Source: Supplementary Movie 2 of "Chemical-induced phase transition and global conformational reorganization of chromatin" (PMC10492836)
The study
The authors treat cells with small chemicals, including the anticancer drug adriamycin (doxorubicin), and use microscopy, sequencing and test-tube assays to ask whether and how these affect chromatin.

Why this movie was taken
It is a FRAP (fluorescence recovery after photobleaching) test on adriamycin in living mouse embryonic fibroblasts, treated with 1.5 µg/ml adriamycin for 4 h before imaging. Red is the drug's own fluorescence (561 nm laser); there is no separate DNA marker. The authors call the bright red spots in the nucleus adriamycin condensates. A circular area of 3.51 µm² was bleached with a 488 nm laser for 100 ms, after pre-bleach images. A white arrowhead marks one spot; the boxed inset at top right appears to enlarge it, though neither is explained. The printed clock runs from 00:00 to 03:10, probably min:s, but no unit is given and the methods state 1 min of monitoring after bleaching. No scale bar is visible.

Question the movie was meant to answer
After bleaching, does the adriamycin signal in the spot change over time, and if so how?

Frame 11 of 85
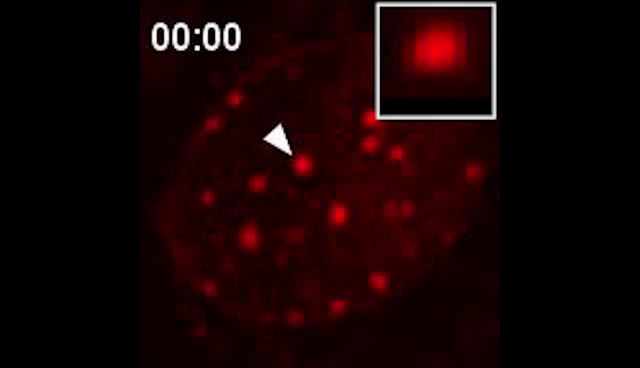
Adriamycin, a small planar drug, has accumulated in the nucleus of this living fibroblast after 4 h of treatment. Its flat rings are known to slide between DNA base pairs, where it can trap topoisomerase II and, in other studies, dislodge histones. Here the drug is its own reporter: it is concentrated in roughly twenty compact, mostly round foci, with a much weaker signal through the nucleoplasm and along the nuclear rim, and little outside. Several foci lie at the nuclear edge. Their number and shape recall mouse chromocentres, the clustered pericentromeric heterochromatin, but without a DNA marker that is a guess. Brightness is also not a direct measure of drug amount, because intercalation usually quenches adriamycin's fluorescence.

The experiment asks whether drug molecules stay put in a focus or trade places with those outside. Bleaching destroys fluorescence without removing the molecules, so the signal can return mainly if unbleached drug enters. A free molecule this small would cross a focus in milliseconds, so slow recovery would point to binding or a dense, restrictive environment.

At 00:00 the arrowed focus is still among the brightest, and the inset shows it intact, so this is the pre-bleach state or nominal time zero, before any visible loss.

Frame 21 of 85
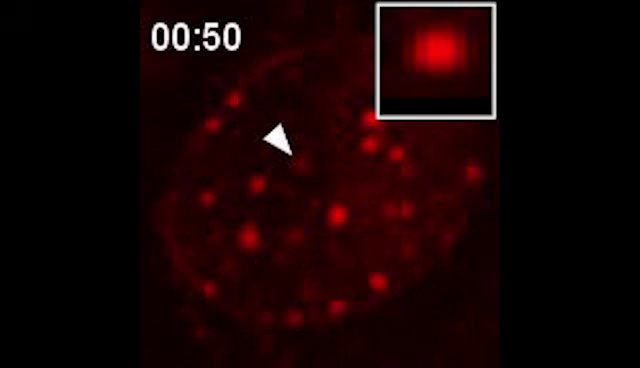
The bleach pulse has destroyed most of the adriamycin fluorescence in the arrowed focus, which is bright at 00:20 and almost gone at 00:40, with about a fifth of its peak above background left. The drug and whatever it binds are presumably still there, but dark. The loss is similar from the core to the edge, so the whole focus was bleached and any large recovery must draw on drug from outside it. Neighbouring foci, even the closest, keep their brightness, so the loss is local and not general fading or drug leaving the nucleus.

By 00:50 a faint haze marks the old site, now about a quarter of the original peak. The gain is small but larger than the flicker of unbleached foci, so it could be the first unbleached drug arriving; dye returning from a reversible dark state would look the same. Most of the signal has clearly not returned. If the clock is min:s, refilling is far slower than free diffusion across a focus, as expected if molecules must first unbind elsewhere, or if little free drug is available.

The inset stays bright throughout, so it does not follow the arrowed focus at the printed time: it is either a different spot or out of step with the main view.

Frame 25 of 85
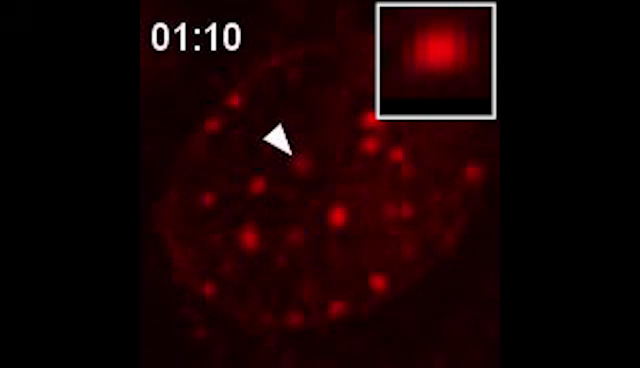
Fluorescent adriamycin is reappearing in the bleached focus: by 01:10 the faint haze of 00:50 has become a distinct, round spot at the same place, still much dimmer than its intact neighbours. This strengthens the tentative reading of early recovery. The simplest explanation is exchange, with bleached molecules leaving their binding sites and unbleached drug from the surrounding nucleoplasm taking their place. Whatever gathers the drug there, perhaps compact chromatin, seems to have survived the bleach and still attracts it.

Neighbouring foci do not brighten in step, which argues against a focus shift or brighter illumination, and none is visibly drained, so the supply is probably the diffuse pool or many foci giving up a little each. Dye returning from a reversible dark state remains possible. If the clock is min:s, this gradual refilling fits repeated unbinding and rebinding better than unhindered diffusion. Whether a fraction is permanently held cannot be judged yet.

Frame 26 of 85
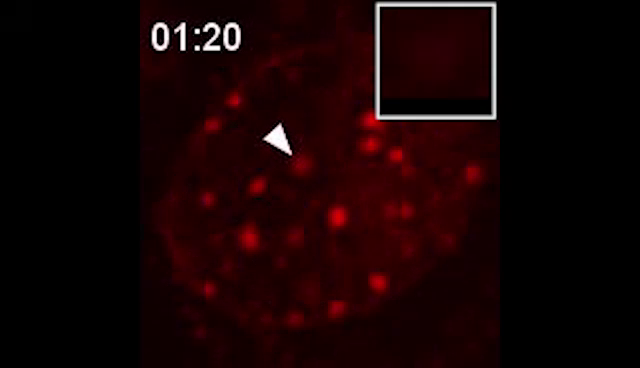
Adriamycin keeps returning to the bleached focus, which is slightly brighter and fuller at 01:20 than at 01:10, at a little under half its original peak and well below its brightest neighbours. One step this small could be flicker, but it continues the rise since 00:40, as expected if unbleached drug is still replacing bleached molecules at binding sites that survived the pulse.

The abrupt change is in the inset, where the bright spot vanishes within one frame. No focus visible in the nucleus dims at this moment, so this is unlikely to be a new loss of drug or a second bleach, unless the focus lies hidden beneath the box. The inset is more likely the arrowed focus replayed with a delay, only now reaching its bleach. It should therefore not be read against the printed clock, and its darkness does not contradict the recovery at the arrowed focus.

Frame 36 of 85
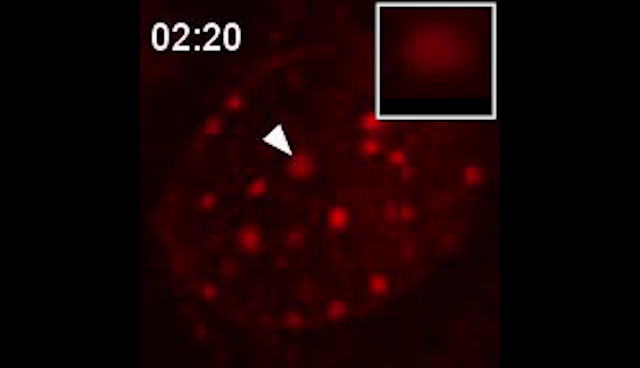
Unbleached adriamycin keeps accumulating in the bleached focus, but its core and its surroundings behave differently. The core brightens until about 01:40, then nearly levels at a little over half its original peak, while the spot goes on spreading. By 02:20 it is roughly a third or more wider than before the bleach, so its outer zone has regained most of its signal while the core has not.

The spreading is probably not simple blur of the whole view, because the unbleached foci keep their widths. The scaffold that holds the drug may have loosened, perhaps through damage by the pulse, or drug may have reached the outer binding sites more readily than the core. A slight rotation or vertical shift of this one focus could also widen it; the nucleus drifts a little during this interval. No bright rim moves inward, so a moving front is not seen, but slower access to the core is not excluded. A rise lasting this long makes recovery from a short-lived dark state less likely, if the clock is min:s.

Several unbleached foci lose around a tenth of their signal by 02:20 while others hold. Donated drug, slow fading and drift all fit, so the source of the incoming drug is not identified.

The inset spot reappears from darkness, faint at 01:40 and clearer and broad by 02:20, repeating the arrowed focus's earlier recovery and supporting the delayed-replay reading. Whether some drug is held permanently remains open.

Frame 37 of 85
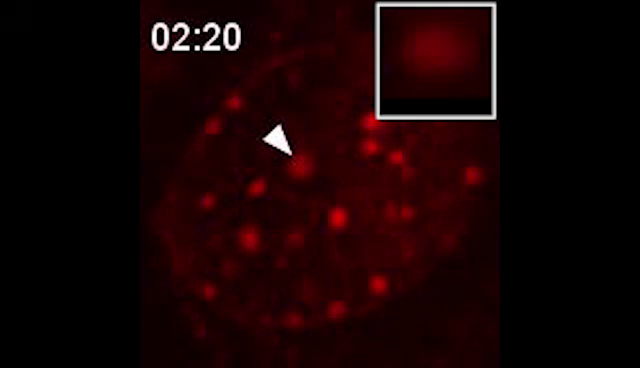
The adriamycin foci show no visible change here, and the printed clock still reads 02:20, so this is probably the same exposure shown again. The bleached focus holds the partial signal it had regained, still dimmer at its centre than the brightest intact foci, and its neighbours keep their brightness and positions.

This stillness should not be read as a plateau. With no clock time elapsed, it cannot show whether unbleached drug is still replacing bleached molecules, whether exchange has reached balance, or whether some drug is held too tightly to swap. My suggestion that refilling may be slowing therefore gains no support. The pair does give a rough idea of display noise, since the tiny differences between them carry no biology, and the focus's rise from 01:20 to 02:20 is clearly larger than that. Later clock times are needed to judge how complete the exchange becomes.

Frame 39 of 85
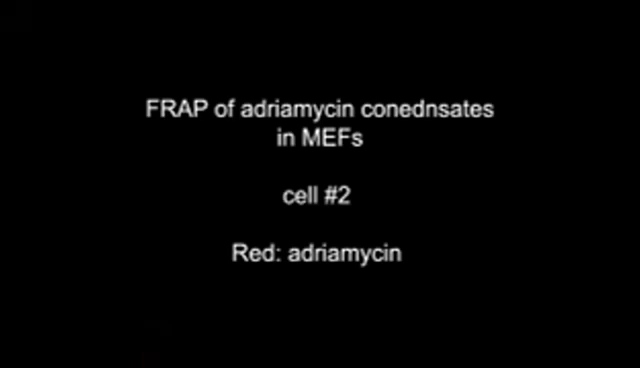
The first fibroblast's record ends here with the core of its bleached focus only partly refilled. The blank view is a title card introducing a second cell, not a loss of adriamycin. In the last image, still stamped 02:20, the arrowed focus peaks at a little over half its original height above background and is dimmer at its centre than the brightest intact foci. It is also broader than before, so its total signal has recovered much further than its peak. If the clock is min:s, somewhat under two minutes of exchange with unbleached drug restored much of the signal but not the compact, bright core.

The later times I hoped for do not exist for this cell. The weak core could reflect drug held too tightly to swap, unfinished exchange, fluorescent molecules lost from a limited nuclear pool, or a focus that loosened or shifted in depth, leaving its signal spread more widely.

The second cell, also a fibroblast with adriamycin as its own reporter, offers an independent test. Similar gradual recovery there would suggest that slow turnover is a general property of these foci, and its shape would show whether broadening is a quirk of one focus.

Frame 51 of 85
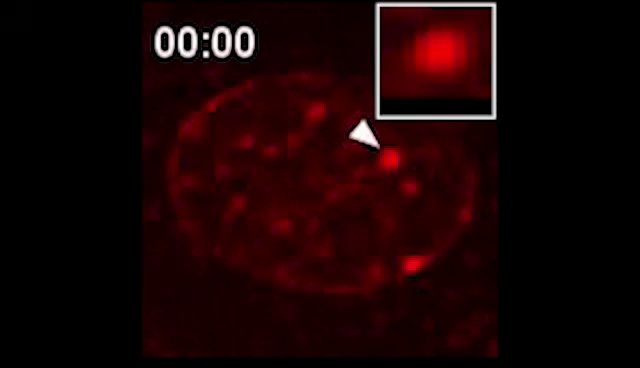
In this second fibroblast, adriamycin has again gathered in nuclear foci, so drug clustering is not peculiar to the first cell. The distribution is more uneven, though: the arrowed focus and one at the nuclear edge are strongly bright, a few others rise about half as far above the nucleoplasm, and many fainter ones barely stand out. The drug also traces the nuclear rim, perhaps through the compact chromatin that lies against the lamina, although no DNA marker confirms this.

The clock has restarted at 00:00 and the arrowed focus is intact, so this is the baseline before any visible bleaching. If the nucleus is of typical fibroblast size, the 3.51 µm² bleach circle would cover this whole focus. Any recovery from entering drug would then have to come from outside, not from mixing within the focus. The dim neighbour and the bright edge focus can serve as unbleached controls. The inset shows a matching bright spot, but may again lag behind the main view.

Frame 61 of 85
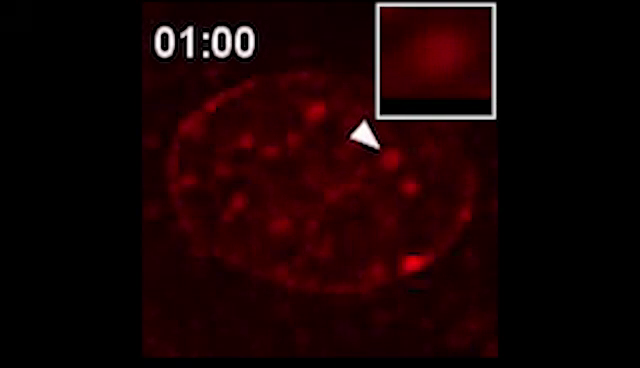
The bleach has destroyed more than half of the adriamycin fluorescence in this second cell's focus, which is bright at 00:10 and dim by 00:30. The neighbouring focus and the bright one at the nuclear edge keep their signal, so the loss is again local. Unlike the first cell's focus, which kept about a fifth of its peak, this one keeps a little under half and remains a distinct, faint spot. Either the pulse spared some drug, for example molecules above or below the best-bleached plane, or some fast exchange took place before 00:30; the frames cannot separate these.

The focus is still at its dimmest at 00:40, then regains nearly a tenth of its original peak by 01:00 while the neighbour and the edge focus stay level. This is probably the first unbleached drug entering, although a few faint foci also look a little clearer, so one step is weak evidence. If the clock is min:s, most of the drug is not replaced within about half a minute, consistent with the slow turnover in the first cell.

The inset starts to dim at 00:30, with the focus, but falls in steps until 01:00, so it is still not safe to read against the clock.

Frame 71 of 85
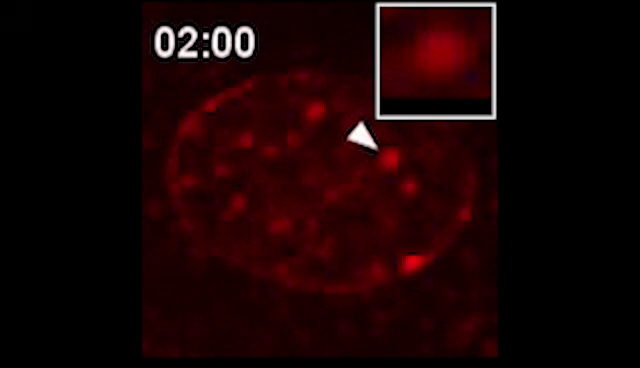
Unbleached adriamycin is refilling the second cell's focus, replicating the exchange seen in the first fibroblast. The arrowed focus brightens steadily from 01:00 to 02:00, from about level with its nearest neighbour to clearly brighter than it, reaching around seven tenths of its original peak. The neighbour, the bright edge focus and the diffuse nucleoplasm do not rise with it, so the gain is real and local. The small rise before 01:00 now reads as the start of this recovery.

The focus keeps its original width as it brightens, unlike the first cell's focus, so broadening is not a necessary part of recovery. Because the bleach circle probably covered the whole focus, much of this drug must have come from outside it. Repeated release and recapture at surviving binding sites would explain both the slow pace and the return to the same place; the movie does not show whether those sites are DNA or stacked drug. The focus still looks weaker than the edge focus, which it roughly matched before bleaching, so recovery is substantial but incomplete so far. No plateau is evident yet, leaving a permanently held fraction unproven.

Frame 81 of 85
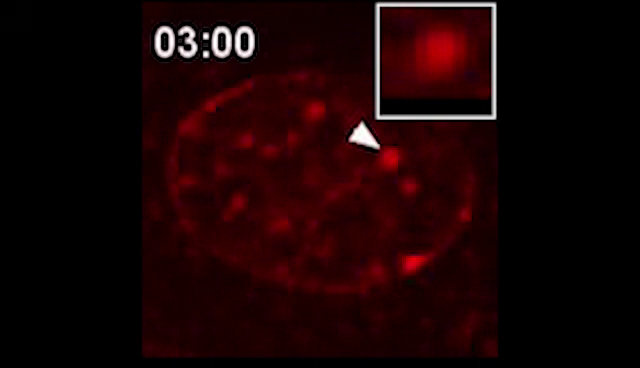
Adriamycin is still refilling the second cell's bleached focus, at a somewhat slower pace. From 02:00 to 03:00 the focus rises from about seven to eight tenths of its original peak. The gain is smaller than in the preceding minute, roughly 60% of the earlier rate, but larger than the flicker of the unbleached foci. Some slowing is expected as the drug inside becomes a mixture of bleached and unbleached molecules like that outside, so that each swap changes the signal less. Balance has not clearly been reached.

The focus now clearly outshines its nearest neighbour but stays weaker than the edge focus, which holds steady. Because the signal is still climbing, the remaining shortfall may be mostly unfinished exchange; tightly held drug or fluorescent molecules lost from a limited nuclear pool could add to it. No other focus visibly drains, so the supply is probably spread widely.

The printed post-bleach span exceeds 2 min if the clock is min:s, whereas the methods state 1 min, so the shape of the recovery is more secure than any absolute rate.

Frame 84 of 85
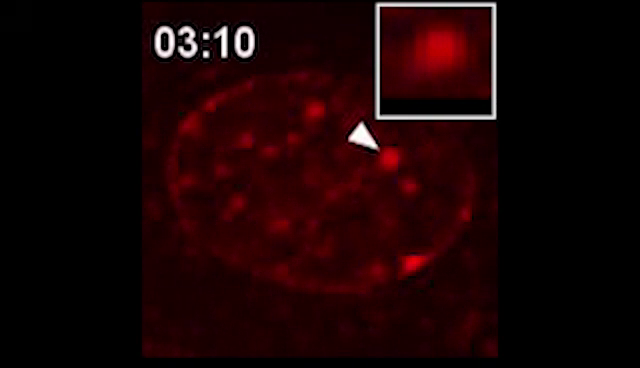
Adriamycin in the second cell's bleached focus shows at most a small further gain from 03:00 to 03:10. Several unbleached foci flicker by a similar amount, while the arrowed focus stays brighter than its nearest neighbour and dimmer than the edge focus. One 10-unit step cannot establish a plateau, and the climb over the previous minute suggests that exchange was still going on near the end of the record, with a little over eight tenths of the original peak restored.

Together, the two cells answer the movie's question: the signal returns gradually and in place. The first cell's core levelled at little more than half its height while the spot broadened; the second kept its width and had not clearly levelled. The foci are therefore probably not inert drug deposits. At least part of their adriamycin seems to trade with drug elsewhere in the nucleus, while whatever gathers it stays put. Repeated unbinding from and rebinding to DNA would suffice, and so would partitioning into a dense, liquid-like condensate. In other work, classical FRAP likewise failed to tell phase separation from binding to clustered sites (PMC9758202). Nor does recovery show whether the missing signal is tightly held drug, unfinished exchange or fluorescence lost to the bleach.

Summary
Adriamycin, a fluorescent DNA intercalator, gathers in nuclear foci of two living fibroblasts, with weaker signal in the nucleoplasm and along the nuclear rim. Bleaching darkens drug molecules without removing them, so returning signal mainly reports unbleached drug entering. In the first cell, the arrowed focus is bright at 00:20 and keeps about a fifth of its peak at 00:40. A distinct spot is back by 01:10. Its core nearly levels after 01:40 at a little over half its original height, while the spot goes on broadening until the record ends at 02:20. In the second cell, the focus keeps a little under half its peak at 00:30, starts to recover by 01:00, reaches about seven tenths by 02:00 and a little over eight tenths by 03:10, at unchanged width. Unbleached foci change far less: several in the first cell lose around a tenth, and the main ones in the second hold. The likeliest mechanism is exchange: bleached drug leaves, unbleached drug enters, and whatever gathers it survives. If the clock is min:s, this is far slower than free diffusion, so binding or a dense environment probably limits it.

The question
Yes: after bleaching, the signal in the spot returns gradually, in the same place, substantially but not completely within the record. The movie answers this clearly for direction and only partly for rate and extent. Frames 21, 25, 26 and 36 show loss and recovery in the first cell; frames 51, 61, 71, 81 and 84 show them in the second, where the gain slows moderately after 02:00 without a clear plateau. Frame 37 only repeats 02:20. The fractions are approximate, from compressed display images. The clock's unit is uncertain, its span disagrees with the methods, and there are two cells. Recovery shows that adriamycin is probably mobile; it does not prove a liquid condensate rather than reversible binding, which classical FRAP could not separate in other work either (PMC9758202). The inset is out of step with the main view in the first cell and was not used for timing.

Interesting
First, the first cell's focus refills as a wider, flatter spot, while its unbleached foci and the second cell's focus keep their widths. The pulse may have loosened the scaffold, drug may reach outer sites sooner, or this focus may have shifted in depth. I am fairly sure of the broadening, unsure of the cause. Z-stacks with a DNA or HP1 marker during recovery, and bleaching half a focus, would test it.

Second, the foci hold their arrangement apart from a slight common drift, and a close pair in the first cell stays separate from 00:00 to 02:20. The drug may exchange on an anchored scaffold, probably chromatin, rather than in freely merging droplets. The stability is clear over this short record; imaging a chromatin marker alongside the drug over hours would test the cause.

Third, adriamycin traces the nuclear rim, more clearly in the second cell, perhaps by binding lamina-associated chromatin; silent chromatin is known to be held there in other cells (PMC9839372). The rim is clear; its identity is a guess. Lamin co-imaging, and bleaching rim and foci separately, would show whether binding and exchange differ.

